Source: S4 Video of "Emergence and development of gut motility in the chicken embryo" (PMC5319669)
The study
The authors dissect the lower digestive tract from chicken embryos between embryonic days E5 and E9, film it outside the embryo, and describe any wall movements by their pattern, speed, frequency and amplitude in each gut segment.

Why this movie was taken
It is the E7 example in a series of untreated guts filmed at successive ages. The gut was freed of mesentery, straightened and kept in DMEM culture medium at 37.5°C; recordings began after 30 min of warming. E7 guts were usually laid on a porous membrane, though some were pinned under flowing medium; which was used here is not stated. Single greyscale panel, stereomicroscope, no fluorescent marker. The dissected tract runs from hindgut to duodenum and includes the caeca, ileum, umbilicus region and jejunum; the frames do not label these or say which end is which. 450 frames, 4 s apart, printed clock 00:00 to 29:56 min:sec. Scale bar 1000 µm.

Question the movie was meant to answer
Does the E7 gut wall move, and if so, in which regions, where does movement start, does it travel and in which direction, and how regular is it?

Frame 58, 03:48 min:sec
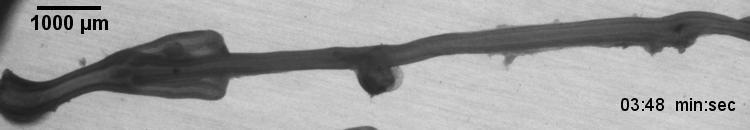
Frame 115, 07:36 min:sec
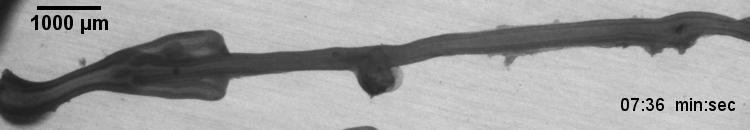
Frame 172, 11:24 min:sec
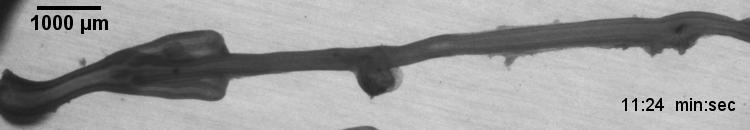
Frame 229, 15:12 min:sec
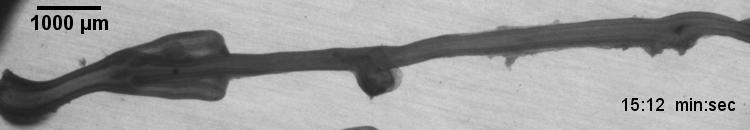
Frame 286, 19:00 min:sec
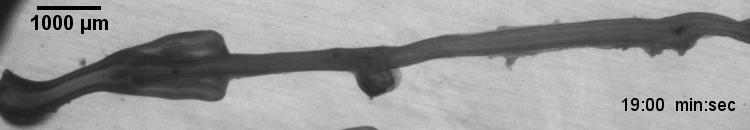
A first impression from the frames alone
Only the ileum slows, and longer intervals do not restore its speed. By the note measurements, ileal waves fall from about 24 µm/s to 15-18 µm/s when entries come about 60 s apart, then to 11-14 µm/s later. Late intervals at the umbilicus are again longer (92-140 s), but speed does not recover. Simple incomplete recovery between beats therefore does not explain it alone. Caudal jejunal rings stay near 24-25 µm/s, which argues against uniform cooling or run-down. Inference: coupling or excitability declines slowly in the least mature muscle, through fatigue, handling injury or stretch. The interval comparison mixes ileal entry and umbilical arrival times, so it needs re-measuring.

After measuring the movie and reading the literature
Embryonic gut waves slow after crowded beats
In one seven-day chick gut, all 15 contraction waves crossing the ileum after waves began arriving more often were slower than all 5 before, at about 60% of the starting speed, and a single longer pause did not restore it; whether recent crowding or a one-time change caused this is untested.

The decisive test, a long late rest under pacing, cannot be made from this movie, and the late waves taken alone do not show the memory I favour. What follows separates what is seen from that inference.

A contraction wave in the seven-day chick ileum travels from the caecal base towards the umbilicus. The first reader said these waves slow, that longer pauses do not rescue them, and that only the ileum is affected.

The slowing is seen. Kymographs tracked by three methods agree. All 15 waves from frame 150 on (11-17 µm/s) are slower than all 5 before (21-26). At matched entry intervals of at least 95 s, 4 of 4 late waves (12.6-13.7) are slower than 4 of 4 early ones (21.0-22.7). Using entry times alone settles the first reader's own worry about mixed intervals.

'Only the ileum' does not hold. Aboral jejunal waves slow at 3 of 4 positions, and by 13% at long intervals. Both segments share the same interval dependence; the ileum slows more.

The cause is untested. The fall begins when entries crowd from 95-180 s to about 60-75 s apart, takes about six beats, then stops. A decaying count of past beats, about five minutes long, explains 91% of the variance; time alone 62%, last interval alone 42%. I favour conduction with a multi-beat memory, about 50%. Against it: a single step near frame 140 explains 84%; among the 15 late waves speed does not follow interval significantly (p=0.35; three-interval mean p=0.17); the fit weakens to 73% if the gut beat every 80 s before filming; and the first five waves already drift down. The first reader's slow decline is not excluded, though the plateau, constant ileal width and return of amplitude in 2 of the last 4 waves speak against steady run-down.

None of 4 other movies opened offers a test. The E8 ileum falls from about 19 to 11-13 µm/s as its waves become organised, without a rested phase.

The paper gives one speed per gut and calls the ileal beat the most stable. Its E7 kymograph appears to start near frame 134, leaving out the early fast waves (my alignment). Its CoCl2 data, lower frequency without speed change, do not favour rate dependence. Recovery and memory of conduction are known in heart (abstracts only). Of the papers opened, the source is nearest, and it has no wave-by-wave analysis. This is a new case of a known kind, in one gut.

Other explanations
1. Slow intrinsic decline through fatigue, handling or stretch, as proposed (about 23% as main cause). For: 4 of 4 matched late waves slower; ileal time trend -19±4% per 10 min beyond the last interval; first five waves already drift down -0.49 µm/s per min without crowding. Against: most of the fall takes ~6 min, then stops; ileal width constant; amplitude falls from 1.5-1.9% to 1.0-1.2% (waves entering at frames 232-317, bar one of 1.16-1.17 at their edges) and returns to 1.62% in 2 of the last 4 waves (1.32, 1.62, 1.62, 1.27).
2. One switch near frame 140 changing both pacing and conduction, e.g. a new entry site near the caecal base, or medium/temperature (about 20%). For: step model R2 0.84; no late-only dependence on interval. Against: graded over six beats; no visible change at that frame.
3. Single-interval recovery alone: insufficient (R2 0.42; 4 of 4 matched mismatches), though the interval does matter (rho 0.53, p=0.02).
4. Uniform cooling or run-down: unlikely (about 4%); jejunum -13% against about -40% at long intervals.
5. Tracking, focus or drift: about 3%; three methods agree.

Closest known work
Nearest paper opened: PMC5319669 (source): same movie, speed per gut; what is left as new is the wave-by-wave fall and the failure of one long pause to restore speed. PMC8874353 (opened, passages): E8-E12 chick wave velocities per specimen; no interval or within-recording analysis in those passages. PMC10245550 (opened, passages): 1-min optical pacing of E12 chick hindgut/cloaca; mentions a refractory period, no speed-interval relation there. PMC11458798 (opened, passages): mouse calcium waves; speed depends on age and MLCK block. Not opened, search abstracts only: PMC13725593 ('cardiac memory' over earlier beats, rabbit heart, the closest principle), PMC4887808 and PMC3106008 (conduction velocity restitution, mouse heart). PMC4572367 and PMC6826228 could not be opened. Eight searches found no such report in embryonic gut; the open collection is incomplete.

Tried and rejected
Last-interval model (R2 0.42) and linear time model (0.62) rejected as sufficient. Went against the memory reading: no significant late-only dependence on last interval (p=0.35) or three-interval mean (p=0.17); step model nearly as good (0.84); strong dependence on the assumed pre-movie rate; drift in the first five waves; CoCl2 halving frequency without speed change (Fig 6b). Went against 'only ileum': jejunal fall at 3 of 4 positions. Hindgut speed: too quick to sample. Post-umbilical rings: noisy, biased near collisions. Stretch: ileal width constant, though jejunal width rises about 8-10%. Failed conduction of three waves was seen by eye and not measured.

